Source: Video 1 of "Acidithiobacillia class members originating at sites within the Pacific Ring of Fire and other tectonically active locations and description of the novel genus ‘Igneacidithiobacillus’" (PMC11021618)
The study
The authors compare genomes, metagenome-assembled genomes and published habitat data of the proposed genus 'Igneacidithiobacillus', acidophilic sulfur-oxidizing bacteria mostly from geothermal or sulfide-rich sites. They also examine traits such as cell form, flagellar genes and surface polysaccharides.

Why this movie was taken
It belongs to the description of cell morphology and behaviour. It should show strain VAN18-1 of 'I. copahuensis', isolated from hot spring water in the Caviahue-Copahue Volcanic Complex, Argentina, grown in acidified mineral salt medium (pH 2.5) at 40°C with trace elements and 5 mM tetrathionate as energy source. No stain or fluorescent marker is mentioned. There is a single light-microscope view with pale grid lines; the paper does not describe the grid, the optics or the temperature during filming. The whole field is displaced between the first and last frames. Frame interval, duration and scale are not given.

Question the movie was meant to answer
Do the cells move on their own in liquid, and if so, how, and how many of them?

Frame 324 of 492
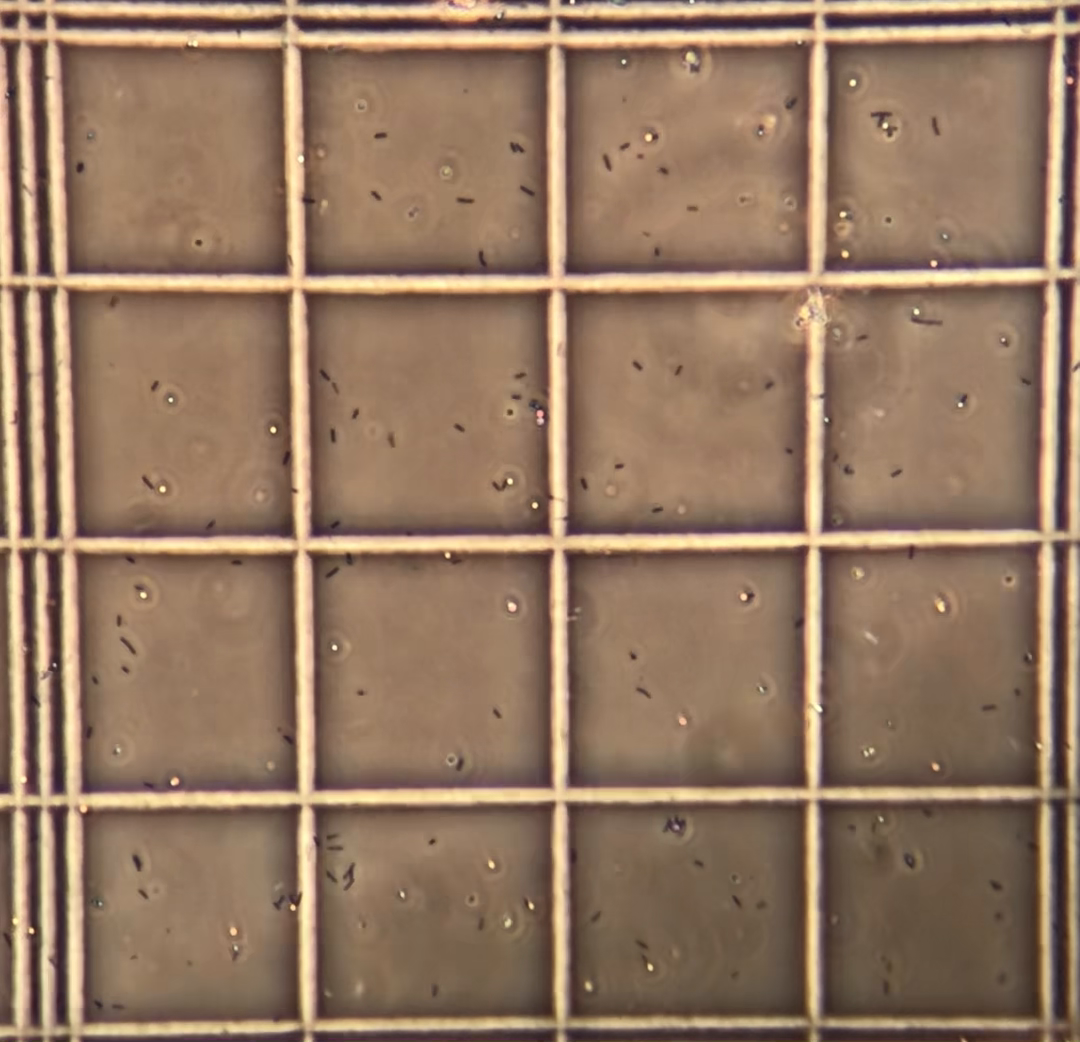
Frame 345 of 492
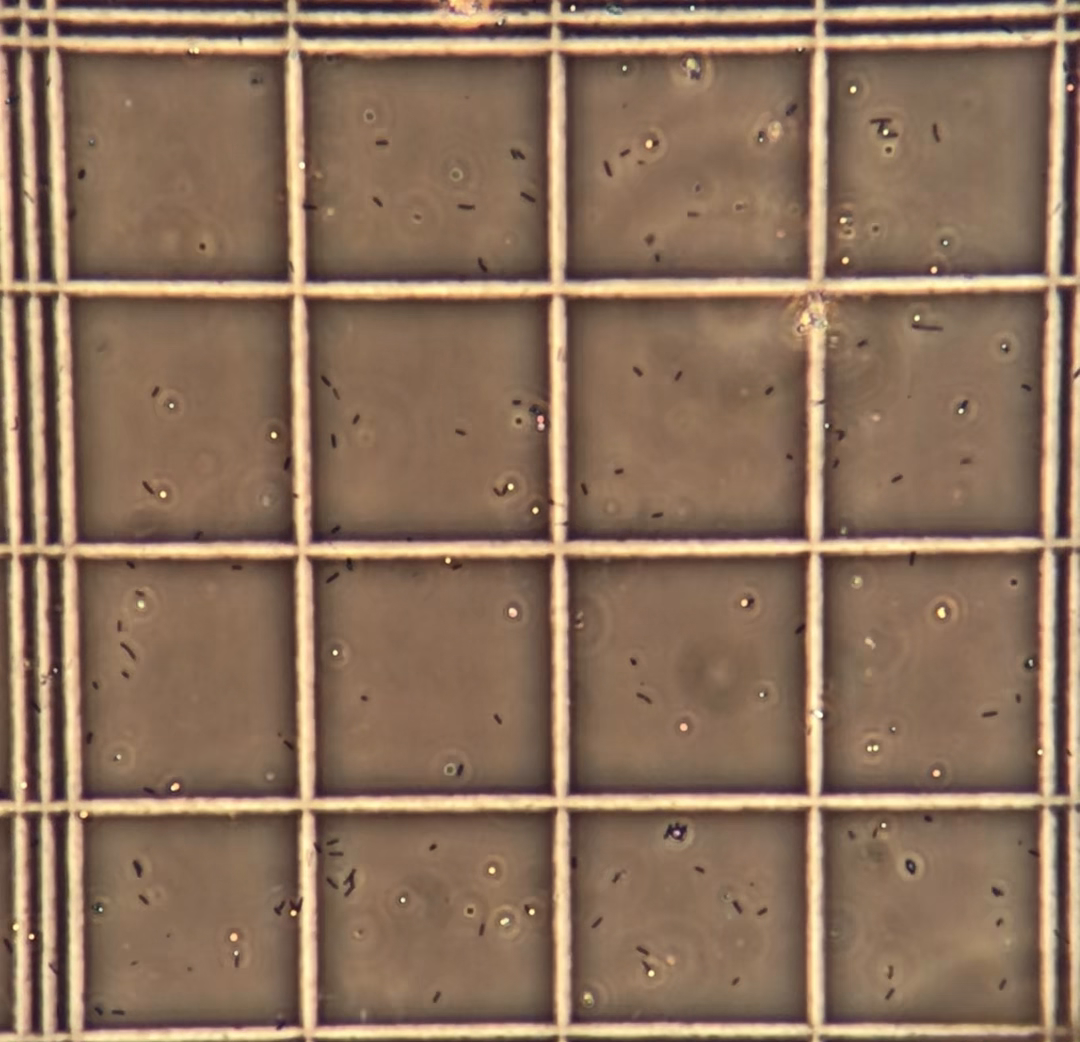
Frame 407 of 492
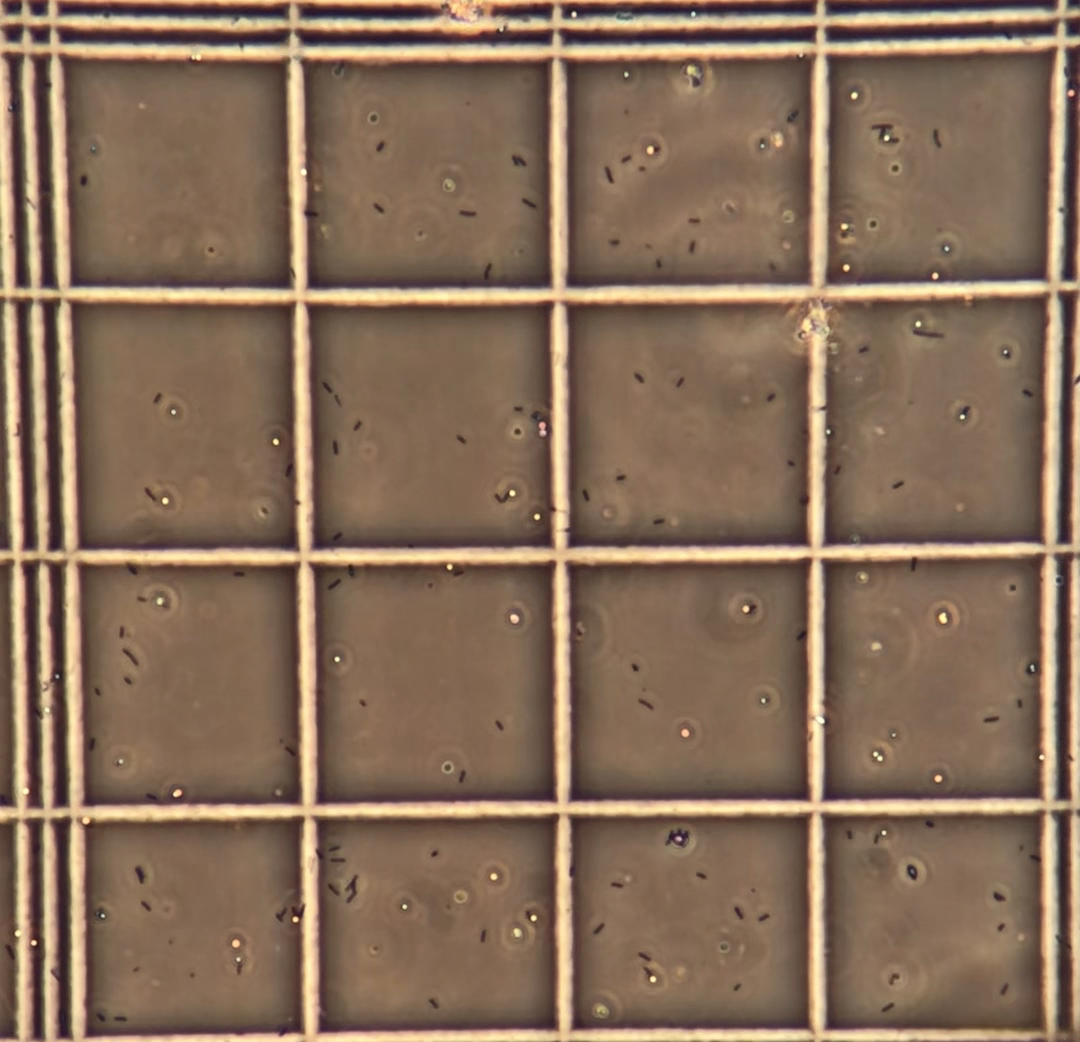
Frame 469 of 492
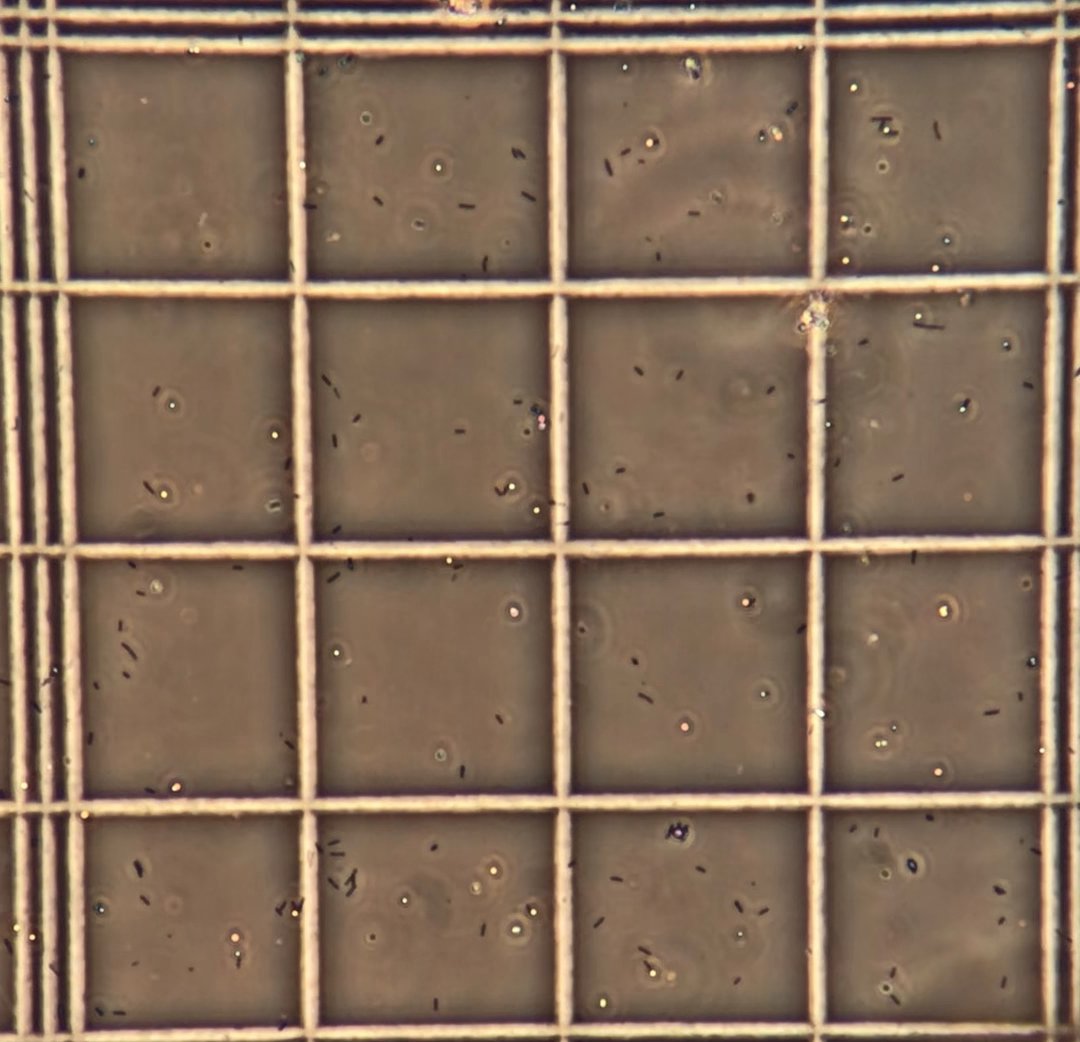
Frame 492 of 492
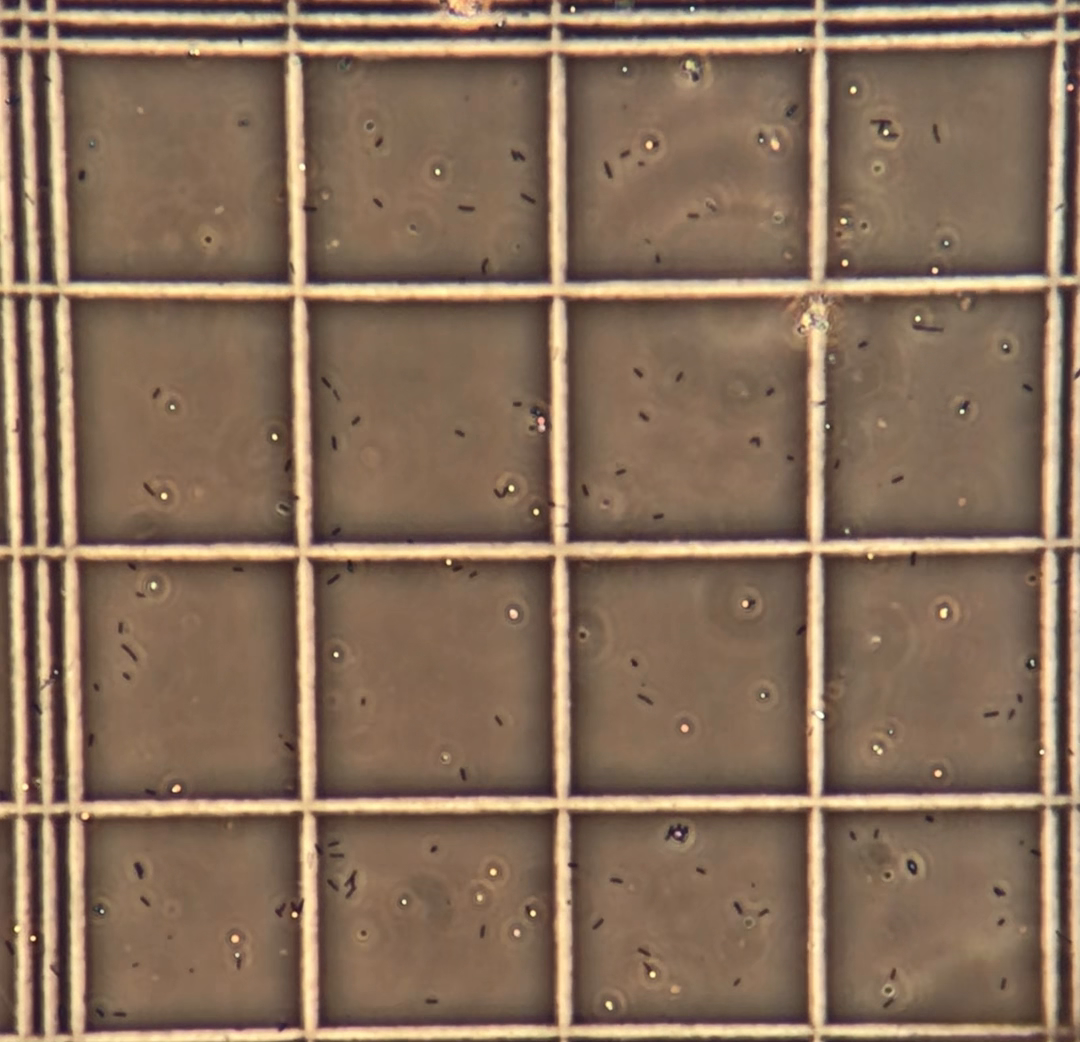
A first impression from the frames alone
A rod appears among the parked cells and then stays put. In the close-ups I see no rod at this spot up to frame 337. A sharp dark rod is there at 345, lies at a different angle at 351, and then keeps nearly the same grid position to 492. The notes record a take-off from a cluster but no lasting arrival. If this is a landing, cells are still joining the parked population during filming, so the still majority could include recent swimmers, and the share swimming at one moment would understate the share able to swim. The sampled frames do not show the approach, so active swimming and slow settling into focus both remain possible.

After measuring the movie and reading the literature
One swimming bacterium lands and stays put
One hot-spring bacterium swims in from out of focus, stops abruptly, swings across its line of approach, and then stays as still as the parked cells around it until the film ends.

Did a rod that shows up among parked cells really arrive, and how? One cell did, in one movie. In drift-corrected frames a dark smudge comes up from below at about frame 335, travels 5.9-6.9 pixels per frame, roughly half a body length, and sharpens as it goes. It slows at 345 beside a small hovering particle and has stopped by 346. Its long axis swings from along the approach to across it, about 95 degrees by frame 352. From then to frame 492 it stays, jittering by 0.2 pixels in position and 1.8 degrees in angle, like the parked cells.

Settling can be set aside: a sinking cell would sharpen in place, and this one ran about 40 pixels lengthwise. Flow can be set aside: 70 parked sites moved a median 0.3 pixels, at most 2.1, over the same frames, and the particle at the stop hardly moved. A hidden earlier rod can be set aside: a search of every frame finds nothing rod-like at the spot before 343. The first reader's sampled frames simply skipped the approach.

What holds the cell is not tested. Adhesion to the ruled glass is the simplest reading, because it is in focus with its neighbours and keeps its grid position. The small particle is not the anchor: it later wanders around the rod, which does not move. The film ends 148 frames after arrival, so a long pause remains possible.

How far does this carry? Not far. Against this one lasting arrival stand 56 rod-like interior sites present from start to end and no lasting departure that I could find. Two apparent take-offs were swimmers passing over a particle and a cluster. Most swimmers whose track ends I inspected faded from focus or ran onto grid lines. So one still rod is shown to be a recent swimmer, and counting moving cells at one instant can miss such a cell. How many of the still cells came this way, and so the size of any undercount, cannot be said.

The paper uses the movie only to call the strain highly motile, and the legend says only that cells swim across the field; Figure 6 shows no behaviour. Landing and stopping are known steps of attachment, described for E. coli, Pseudomonas and others. In the related A. caldus, flagella and c-di-GMP affect attachment to sulfur, measured at end points. What is left as new is one filmed landing in this species: real, tidy and ordinary.

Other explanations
Slow settling into focus: 0.02. A settling cell would sharpen in place; this one ran about 40 px lengthwise first.
Same rod present earlier, blurred or end-on: 0.01. Every-frame search negative before 343, and the incoming smudge is followed into the spot.
Flow or stage jump: 0.01. Controls did not move.
Held by the small visible particle: 0.03. The particle later leaves and the rod stays.
Held by unseen debris or gel rather than the glass: about 0.15, not testable here.
A long pause that would end after filming: not excluded.

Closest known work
PMC8755817 (opened at passages), nearest: E. coli at the landing stage; it cites a scheme of landing, near-surface swimming, stopping, then take-off or adhesion. Same: swimmer reaches a surface and stops. Differs: E. coli, many tracks.
PMC7820011 (opened at passages): P. aeruginosa changes speed and angle near a wall during initial attachment.
PMC12423643 (opened at passages): surface dwell times of several microbes; says cells meeting a wall can attach transiently or permanently, and a few attached cells were seen.
PMC6543871 (opened at passages): A. caldus lacking flagella attaches more to sulfur in static culture; end-point imaging.
PMC4331095 (opened at passages): A. caldus c-di-GMP mutant attaches less to sulfur; end-point imaging.
PMC5491521 (listing only): bacterial adhesion starts reversible through several tethers.
Left as new: only that one such landing is seen in 'I. copahuensis'. No filmed landing in this genus turned up in 4 searches, which is not proof of absence.

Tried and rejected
1. First registration failed on a keyword; redone.
2. First crop used wrong coordinates because the viewer scales crops; redone.
3. Block-difference search for arrivals and departures was swamped by drifting particles, grid edges and brightness changes, and its printed list was cut off; used only to choose places to inspect, which were particles or unchanged rods.
4. Two apparent take-offs: (175,606) at 404-417 is a swimmer crossing over a bright particle; (361,845) near 271 is a blurred swimmer passing a cluster whose resolvable rods are unchanged. The take-off in the first reader's notes was not located, so it is not refuted.
5. Late or gappy sites that I inspected were particles, grid edges, or rods that stay and in two cases pivot in place, (887,1000) and (432,1003). Sites at the field edge enter and leave view with drift and were not used.
6. Swimmer tracking: 39 moving segments, 32 with median speed at or above 3.8 px/frame, the landing cell among them as positive control. Segments are not unique cells, so no swimming fraction is claimed.
Limits of the census: rods inside clusters, on grid lines or out of focus can arrive or leave unseen.

